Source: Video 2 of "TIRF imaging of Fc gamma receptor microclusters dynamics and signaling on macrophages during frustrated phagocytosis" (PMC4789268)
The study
The authors place mouse macrophages on a glass-supported lipid bilayer that carries IgG antibody, a flat substitute for an antibody-coated particle, and use TIRF microscopy to study how Fc gamma receptors, which bind IgG, behave and signal.

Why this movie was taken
It is part of the basic test of the bilayer system; a companion movie uses a bilayer without IgG. A bone marrow-derived macrophage labelled with the membrane dye DiI was dropped onto a bilayer containing biotin-lipid bound by anti-biotin IgG. Single panel, greyscale: the signal is DiI. TIRF excites dye only within about 200 nm of the glass, so brightness reports membrane close to the bilayer, and parts of the cell farther away are dim or unseen. No separate IgG or receptor channel is shown. The printed clock, read as h:min:s, runs from 0 to 2 min 30 s over 31 frames, about 5 s apart. The methods say imaging began 3 min after cells were added, so clock zero is probably not first contact. Scale bar 10 µm.

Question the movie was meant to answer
How, if at all, does the macrophage's membrane near the IgG-coated bilayer change in extent, shape and position over time?

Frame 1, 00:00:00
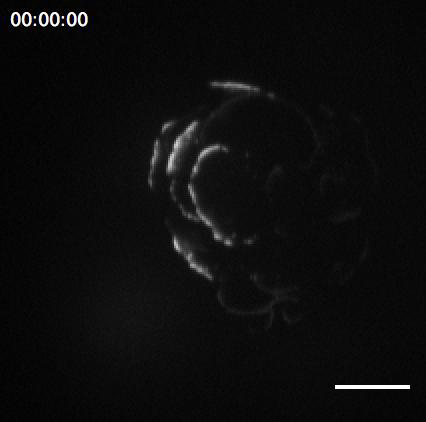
A macrophage recognises an IgG-coated target through Fc gamma receptors, which bind the Fc end of the antibody. In phagocytosis generally, bound receptors cluster, Src-family kinases phosphorylate their ITAM motifs, Syk is recruited, and PI3K and Rho-family GTPases drive actin to push membrane forward over more IgG. Here the target is a flat fluid bilayer that cannot be engulfed, so that advance should become spreading, often called frustrated phagocytosis. The movie asks whether this cell's DiI-stained membrane extends, reshapes or moves on the IgG surface; receptor binding and signalling are not themselves visible.

At clock zero the macrophage has already landed but holds only narrow strips of membrane close to the bilayer. Its faint outline spans roughly 30 µm, yet most of the interior is dark, so most of the underside probably arches beyond the evanescent field. Contact is lopsided: several short, nested arcs are bright along one flank, while the opposite margin is barely detectable. These curved strips are probably the edges of ruffles or lamellipodial folds touching down, with the inner arc perhaps an earlier contact line or a ventral fold. One frame cannot say whether the bright flank is advancing, or whether the arcs are persistent or transient.

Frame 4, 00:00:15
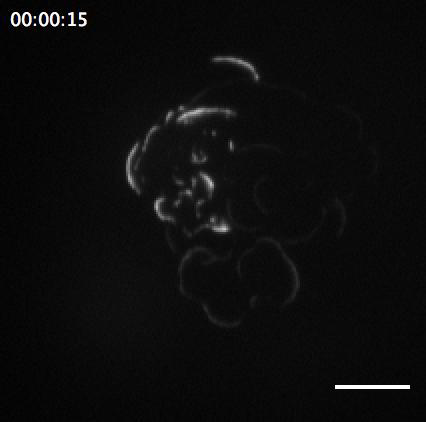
The macrophage is pushing part of its margin outward over the IgG surface while the contacts behind it are remade within seconds. The outermost arc on the bright flank and the separate arc at the neighbouring margin each advance about 3 µm in 15 s, roughly 0.2 µm/s, a pace compatible with actin-driven protrusion. The opposite margin hardly moves, so spreading is polarised.

The nested arcs also travel outward, and the second nearly catches the leading edge. The innermost does so too before breaking into short curls and spots, which makes a fixed earlier contact line unlikely; these are probably moving ventral folds or actin waves that press membrane to the bilayer and then lift it. A lower bright contact on the same flank disappears as faint, rounded lobes enlarge beside it, perhaps ruffles or blebs. The interior stays mostly dark, so the macrophage is exploring rather than sealing a broad contact.

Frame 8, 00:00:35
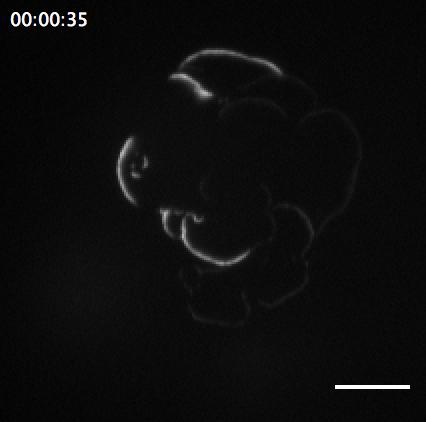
The macrophage turns its scattered inner contacts into a broad front that sweeps outward, leaving a dark underside behind it. Within 5-10 s most of the curls and spots are gone, and short arcs lengthen and join into a scalloped, nearly continuous band around the active half of the cell. Its two sides travel in opposite directions, each about 4-5 µm in 20 s, so this is expansion rather than cell drift, and it strengthens the moving-fold or actin-wave reading. The membrane probably lifts again once the front passes.

The outermost edges gain only about 1 µm, slower than before, although the leading arc roughly doubles in length, so close contact now extends more along the rim than beyond it. As the front nears the rim it breaks, losing contact between the two active edges, and fresh curls appear behind one. The faint opposite margin draws in by roughly 2 µm, hinting at retraction or lifting there. Extension is still local and reversible.

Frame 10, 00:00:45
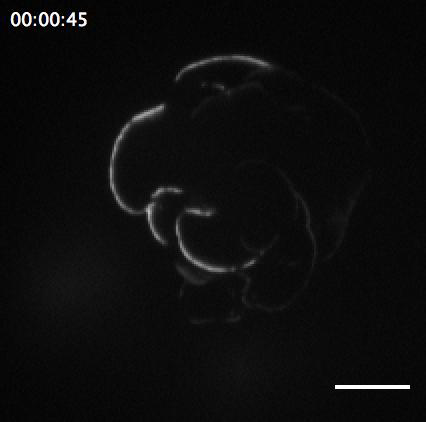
The macrophage now extends its close contact mainly along the rim and holds or gives up ground elsewhere, so its contact area is being redistributed more than enlarged. On the most active flank the arc advances only about 1 µm in 10 s but roughly doubles in length, and the curls behind it are gone within 5 s, which marks them as brief touches. Sideways recruitment of neighbouring membrane, by Fc receptor-IgG binding or a laterally spreading actin wave, could explain this; DiI cannot separate them.

The neighbouring leading edge retreats about 1 µm, and the inner front behind it thins and breaks up without reaching the rim. Two lobes on the other side of the active flank move outward 1-2 µm, and their contact lines curl back toward the cell centre, probably as folds bordering raised membrane.

The faint opposite margin fills its notches and regains about 1 µm, so its earlier withdrawal was at least partly a fluctuation rather than sustained retraction.

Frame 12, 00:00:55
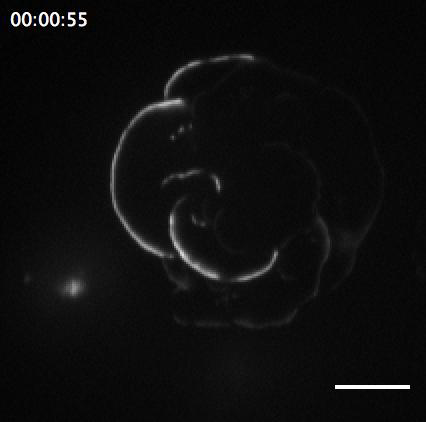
The macrophage is joining its separate contact lobes into a longer leading margin, filling the gaps between them more than pushing its furthest edge outward. By 50 s the main arc has taken over the rim of the neighbouring lobe, and by 55 s it spans roughly 20 µm end to end, up from about 14 µm, although its front has hardly moved. The adjacent arc grows 2-3 µm to meet it while losing contact at its far end, so contact is still being redistributed.

Where the lobes merge, the inner half of their boundary moves 2-3 µm toward the cell centre. A brief patch at the main arc's other end likewise leaves spots further inward. Not every inner line moves outward, then; these are probably fold remnants pulled back or peeled off as the margin closes.

The faint opposite and lower margins also advance about 1-2 µm and smooth out, so weak spreading now reaches most of the perimeter. Beside the cell, another DiI-labelled body nears the surface, possibly a second macrophage.

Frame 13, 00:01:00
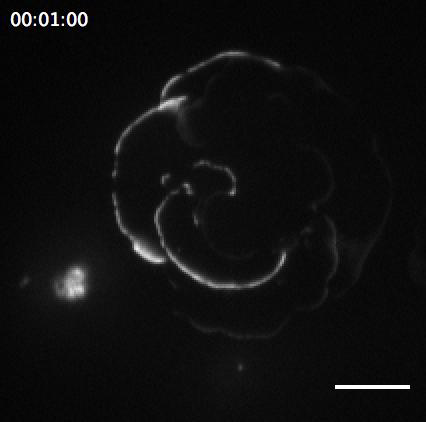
The macrophage's main leading arc stalls and loosens, while nested fronts behind it keep expanding. The arc's outer edge barely moves, but its middle breaks into spots, so even an established contact can lift within 5 s. At its lower end the line thickens into a patch 1-2 µm wide, sharp outside and fading inward, as expected of a sheet pressed down at its rim and sloping away from the bilayer.

The next front inward bulges about 2 µm towards the stalled arc, roughly 0.4 µm/s, and closes its gap, with a fainter arc growing behind it. Fronts therefore arise repeatedly in the same region, as waves would, but this is about ten times the speed reported for expanding actin rings in macrophages on IgG-coated glass (0.04 µm/s; PMC12111861). A fast lamellipodial edge or a membrane fold rolling over the bilayer is at least as likely as such a ring. The central pieces I read as peeling remnants are probably partly a front too: they join and travel about 2 µm towards the opposite side.

The weaker margins gain about 1-1.5 µm, so spreading continues away from the stalled arc. The neighbouring DiI-labelled body broadens as more of its membrane reaches the bilayer.

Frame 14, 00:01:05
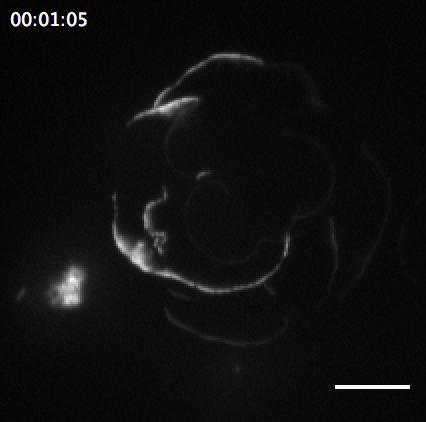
The macrophage renews its rim where an inner front arrives and loses contact beside it. The main arc's loosened middle disappears over about 9 µm within 5 s. No line appears just inside the gap, so the membrane probably lifted, though rapid retraction is possible. At the arc's lower end, the next front moves out about 2 µm, joins the thickened patch and forms one continuous edge that bulges about 1 µm further. An inner front can therefore become margin, whatever drives it; DiI cannot separate an actin wave from a moving fold. The front tears here: its unmerged part becomes a short arc ending in a tangled curl, probably crumpled membrane.

Behind it, the faint arc widens about 1-2 µm into a nearly closed ring, and a faint lobe nearby expands. The central front noted earlier is mostly gone, so its outward run was brief. The lower weak margin gains about 1 µm, while the margin beyond the upper arc draws in about 2 µm: spreading is still uneven and reversible.

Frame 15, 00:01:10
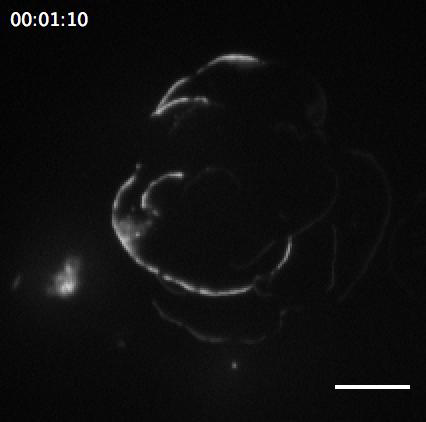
The macrophage is re-forming contact at the torn margin, mostly by extending along it. The lower edge grows about 5 µm into the gap in 5 s while its foremost point stays put. The new tip curves 2-3 µm inside a line between the previous broken ends, so it is probably the incoming front's own edge, not the old contact restored. Across the gap, the upper fragment loses about 3.5 µm, leaving the gap only slightly narrower.

Behind the growing edge, the thickened patch gives way to a speckled haze extending inward, and the tangled curl is nearly gone. The crumpled membrane has probably unfolded into a sheet touching the bilayer patchily, though partial lifting would look similar. The short arc lengthens 2-3 µm inward.

The faint ring behind it breaks up, its upper side shifted outward about 2 µm, and the faint lobe beside it disappears. On the opposite side, another lobe's boundary swings about 2 µm to meet the main edge. The neighbouring body's bright contact shrinks, so its approach is reversible too.

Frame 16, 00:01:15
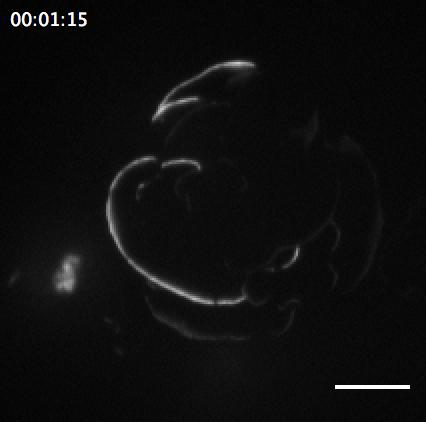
The macrophage consolidates its lower leading edge into one smooth front and resumes pushing it outward. Along most of its length this edge advances about 1 µm in 5 s, roughly 0.2 µm/s, while the haze and most spots behind it vanish. The patchy sheet I proposed therefore did not settle onto the bilayer: its membrane probably lifted, or was drawn into the advancing rim, leaving close contact only at the edge.

The upper end of this edge lengthens but bends toward the cell interior instead of crossing the tear. The short inner front breaks at its base, moves about 2 µm outward and lines up with the rim tip, about 1 µm away. Together they outline a rounded lobe, consistent with inner fronts supplying new margin. A faint arc appears inside the remaining gap, perhaps another front.

Meanwhile the upper margin and the faint opposite margin each draw in about 1 µm, so spreading remains polarised, with gains partly offset by local withdrawal.

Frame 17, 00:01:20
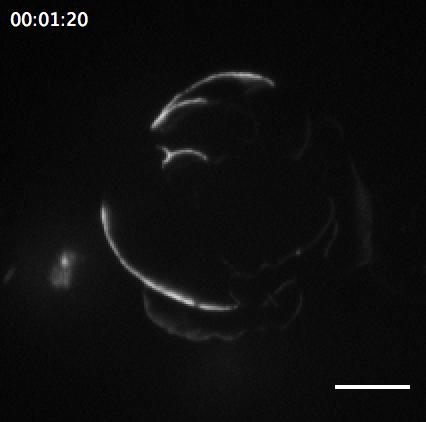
The macrophage loses the rounded shoulder it had just built, while the rest of that lower front keeps pressing outward. About 9 µm of bright edge vanishes within 5 s and no displaced line marks its path, so membrane there probably lifted out of the TIRF field, though fast retraction is possible. Next to the loss, the surviving edge gains up to about 1 µm. The inner front that I thought was supplying new margin did not fuse into a lasting edge: it carries on about 1.5 µm toward the upper arc, and its outer end is now forked, perhaps a leftover from its meeting with the rim.

The upper margin draws in about 1.5 µm again but lengthens about 3 µm along the rim, and its inner branch joins it over a longer stretch, as if two folds were zipping together. The gap between the upper arc and the inner front roughly halves, while a new one opens below.

The faint opposite margin withdraws about 1 µm more, yet it widens from a thin line into a brighter band about 2-2.5 µm across, and the weak lower margin broadens to nearly 3 µm. Membrane on these sides is coming closer to the bilayer, so the withdrawal looks more like a sheet drawing back while pressed down than like lifting.

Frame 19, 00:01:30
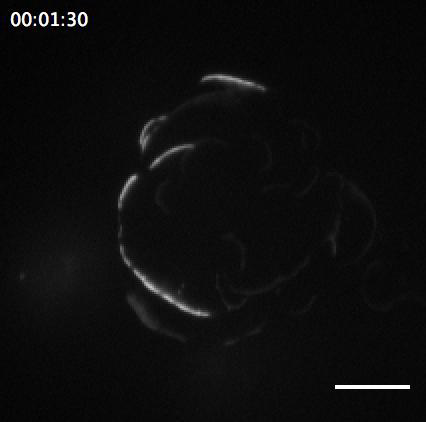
The macrophage draws in its most advanced flank while rebuilding contact around it. The front that was pressing outward retreats about 2 µm, mostly in the first 5 s, then its middle breaks into spots. Retraction therefore seems to precede loss of contact here, unlike the earlier losses with no displaced edge.

Next to it, the rim grows about 4-5 µm into the gap. The inner front sheds its fork, extends outward and lines up with the rim tip about 2 µm away. I dismissed it too early as a source of new margin: together they rebuild the lobe further in, though still unfused.

The upper margin splits instead of finishing its zipping. One piece opens into a small loop and shifts 2-3 µm toward the gap, while the inner fold lengthens, dimly linking the pieces.

The faint opposite margin bulges out slightly again, weakening the case for sustained retraction. Several faint inner arcs suggest new folds or waves, and the neighbouring body loses its bright contact.

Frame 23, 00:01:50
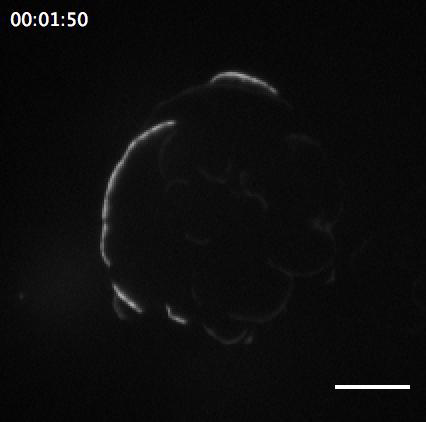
The macrophage rebuilds its active flank into one long front, this time from an inner front that clearly becomes new margin. The broken flank first loses contact over about 11 µm, with no displaced line, so the membrane probably lifted. The inner front and rim tip then fuse within 10 s into a smooth arc. That arc advances about 4 µm in 20 s and extends along the rim to meet the lower edge, closing the gap. The flank ends about 2 µm beyond its earlier position, recovering its retreat. Moving inner fronts can thus rebuild a lost margin, with sideways contact growth completing the edge; whether actin pushes them, DiI does not report.

Older contact is still given up: the lower bright edge breaks into two short pieces, and the upper margin fades to a small piece before recovering.

The faint opposite margin draws in steadily, by about 4 µm. I discounted sustained retraction there too soon, though lifting could contribute. With the active flank advancing, the contact footprint is starting to shift toward it.

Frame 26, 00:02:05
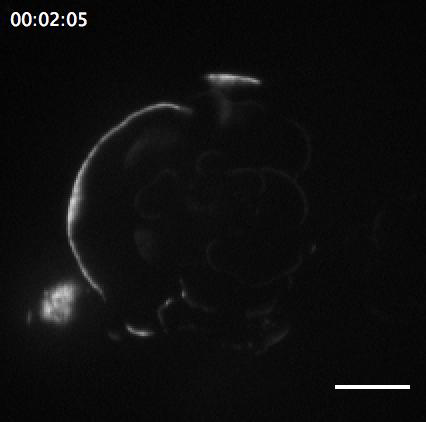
The macrophage's contact footprint now shifts toward its active flank, gaining ground in front while withdrawing behind. The long leading edge advances about 4 µm in 15 s at a fairly steady 0.3 µm/s, and small breaks seen early in this push have closed. No bright inner front reaches it, so waves may help rebuild a lost margin, but this advance does not visibly need them; actin polymerisation at the rim itself probably drives it. The opposite margin draws in about 4 µm, mostly in the first 10 s, although lifting could add to that.

Contact at the ends of the front stays unstable. The lower gap widens, and the neighbouring contact line folds inward while the lobes beyond fragment. The upper arc flattens and loses about 2 µm at its far end as haze spreads inward, probably from a tilting or folding sheet.

The neighbouring body presses a broad, mottled patch onto the bilayer within 5 s, about 2 µm from the rim.

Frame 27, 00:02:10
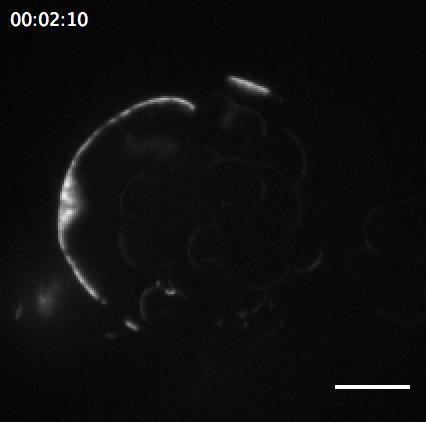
The macrophage keeps driving its leading front over the IgG surface while the sheet behind the foremost stretch comes down onto the bilayer. The front advances about 1.3-1.6 µm through its middle, again near 0.3 µm/s, and about 0.9-1 µm toward its upper end and along the lower flank, so nearly the whole front moves, fastest in the middle, while its lower tip stays almost in place. There in the middle, contact broadens from a line to a streaked wedge up to about 3 µm wide, sharp outside and fading inward. The streaks suggest a pleated sheet, possibly excess membrane buckling behind the rim; the earlier patch was transient, so this may not be lasting adhesion.

Faint inner arcs travel about 2 µm toward this flank without reaching it, and the fold near the lower gap now bulges outward. Faint contact lines on the far side shift about 1 µm inward, continuing the polarised shift. The upper arc loses about 3 µm nearest the front and gains 1-2 µm at its other end, widening the gap. The neighbouring body's patch nearly vanishes in 5 s, so that contact was brief too.

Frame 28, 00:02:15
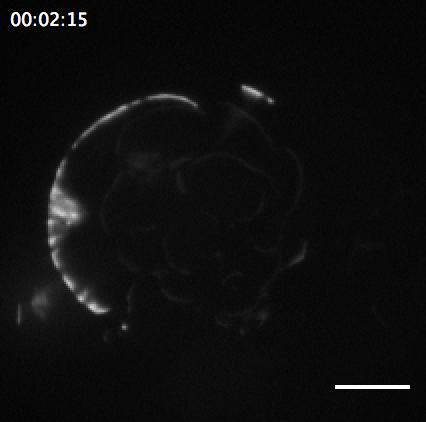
The macrophage keeps advancing its leading front but now holds it to the bilayer in patches. Protrusion shifts from the upper part of the front toward the lower: the centre gains about 1.3 µm, still near 0.3 µm/s, the lower flank speeds up to 1.6-2 µm, and the upper end slows to about 0.3 µm. The lower flank breaks into five or six short segments, so the edge is probably buckling or lifting between adhesive spots as it moves.

The pleated wedge survives and deepens to about 4.5 µm. Its inner edge stays nearly fixed while the rim moves ahead, as expected if this membrane is gripping the IgG surface, perhaps through Fc receptors, rather than being carried forward. It is therefore holding better than the earlier patch, at least for 5 s.

A faint inner arc runs about 2 µm further toward this flank, still some 7 µm behind. The far lower margin draws in about 2 µm and the upper arc about 1 µm while shortening, so the footprint continues to shift forward.

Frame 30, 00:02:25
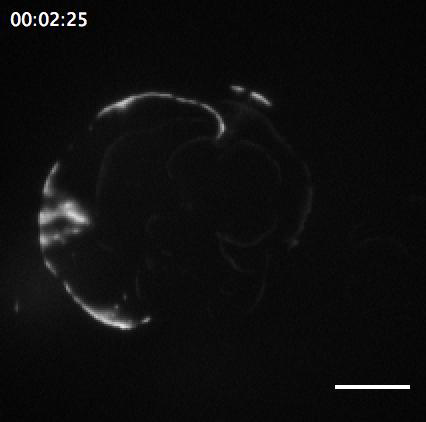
The macrophage slows its advance and reworks the contact behind it. The front's centre gains about 1.3 µm in 10 s, less than half its recent rate. The lower flank's segments fuse within 5 s into a smoother edge that extends 3-5 µm along the rim, then thickens inward, so that patchy contact was temporary.

The pleated wedge persists and deepens to nearly 7 µm, but hollows into two bright ridges around a dark pocket. Its inner tip creeps about 1 µm inward, so my picture of fixed gripping was too simple: membrane is probably also folding or spreading contact rearward.

In the last 5 s, about 8 µm of rim above the wedge disappears, leaving faint specks along its old line, which suggests lifting. A smooth inner arc moves 1-2 µm toward this gap but remains several micrometres behind. The front's upper end lengthens about 4 µm, hooking inward instead of joining the upper arc. The opposite side bulges out about 1 µm while the lower margin fades, so rearward withdrawal is no longer uniform.

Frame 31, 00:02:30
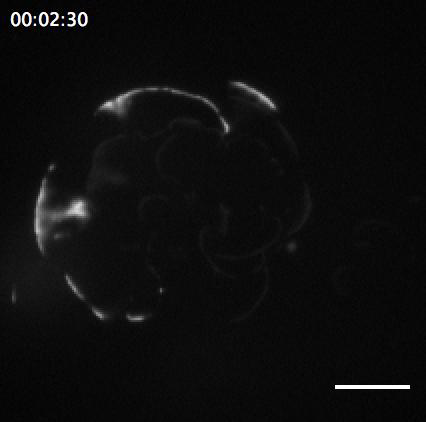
The macrophage repairs its foremost rim while losing ground beside it. Around the wedge, the rim closes into one smooth edge about 12 µm long and gains only about 0.5 µm, so the slowdown continues. Most of the wedge's lower ridge lifts, but its inner end stays put as a bright knob joined to the rim by a fading bridge. That favours a local anchor, perhaps through Fc receptors, more than rearward spreading, though a trapped fold remains possible.

The lower flank draws in about 1 µm and breaks up, losing its thickened patch, so that contact was temporary too. The upper front unhooks and bulges nearly 1 µm outward, and the upper arc's pieces fuse. The rim gap stays open; the inner front moves another 1-2 µm toward it.

The movie ends with the contact extended and shifted toward the active flank but still mostly a changing rim. Whether IgG drives this needs the IgG-free comparison.

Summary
Fc gamma receptors let a macrophage recognise IgG, and in phagocytosis generally their signalling drives actin-based membrane extension. On a flat target this should become spreading. This cell touched the IgG bilayer mainly through thin, constantly remade membrane lines, while most of its underside stayed beyond TIRF reach.

From 0:00 to about 0:55, nested fronts swept outward, lobes joined, and the outline grew from roughly 30 to 36 µm across. From 1:00 to 1:30, rim sections broke, lifted or retreated, and were partly rebuilt. By 1:50 an inner front had fused with the rim into one long margin. From 1:50 to about 2:15 this margin advanced at about 0.3 µm/s while much of the opposite side withdrew or lifted, shifting the footprint toward the active flank. A broader wedge of contact formed behind the rim at 2:10 and shrank to an inner knob and fading bridge by 2:30, as advance slowed. Actin polymerisation probably drove the rim, but neither actin nor receptor signalling was visible, and what moved the inner fronts is open.

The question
The movie answers the question partly. Extent: the outline widened early (0:00 against 0:55), shrank to about 32 µm by 1:50-2:05 as the far side drew in, and regained about 36 µm by 2:30; bright close contact remained mostly a narrow rim. Shape: scattered arcs became a long smooth margin that repeatedly tore and re-formed (1:05–1:20, 1:35–1:50, 2:25–2:30). Position: the active edge ended about 15 µm beyond its start, and the opposite visible margin moved inward by roughly 9 µm, mostly after 1:30 (compare 1:15 with 2:30), so the cell shifted as well as spread. Faint traces remain on that far side, so some apparent withdrawal may be lifting. In the companion movie without IgG, the cell shows only a diffuse DiI haze with no sharp contact lines; it wanders about 3 µm without enlarging. That fits IgG promoting close contact and spreading, though one cell per condition cannot prove it.

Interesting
1. Inner fronts sometimes become margin (1:05, 1:50), but others fade, and the 1:50–2:05 advance needed no visible front. At 0.2-0.4 µm/s they move several times faster than the actin rings reported in macrophages on IgG-coated glass (0.04 µm/s; PMC12111861), so they may be rolling folds or fast lamellipodial edges instead. I am confident of the moving fronts, uncertain of actin waves. Imaging an actin probe with DiI, then acutely inhibiting Arp2/3 or PI3K, would test this.

2. Contact at the rim seldom persists inward, although the surface carries IgG. In the companion Syk movie another cell on IgG also has a thin rim, where receptor-IgG clusters and Syk gather, around a mostly dark interior. Rim contact there does engage receptors, so membrane between clusters may simply be too weakly held. Lifting is likely, its cause uncertain. Multi-angle TIRF or interference reflection, with labelled receptors, IgG and Syk across IgG densities, would test this.

3. The wedge's knob at 2:30 lies within about 1 µm of where the rim stood at 2:05, while the rim has moved on by about 4–5 µm. This suggests a local anchor, though a trapped fold is possible; confidence is low to moderate. In the companion movies, other cells also have strips of Syk or actin running inward from the rim, some ending at receptor-IgG clusters, a similar arrangement. Receptor, IgG and integrin imaging, with Fc receptor or integrin blockade, could identify it.

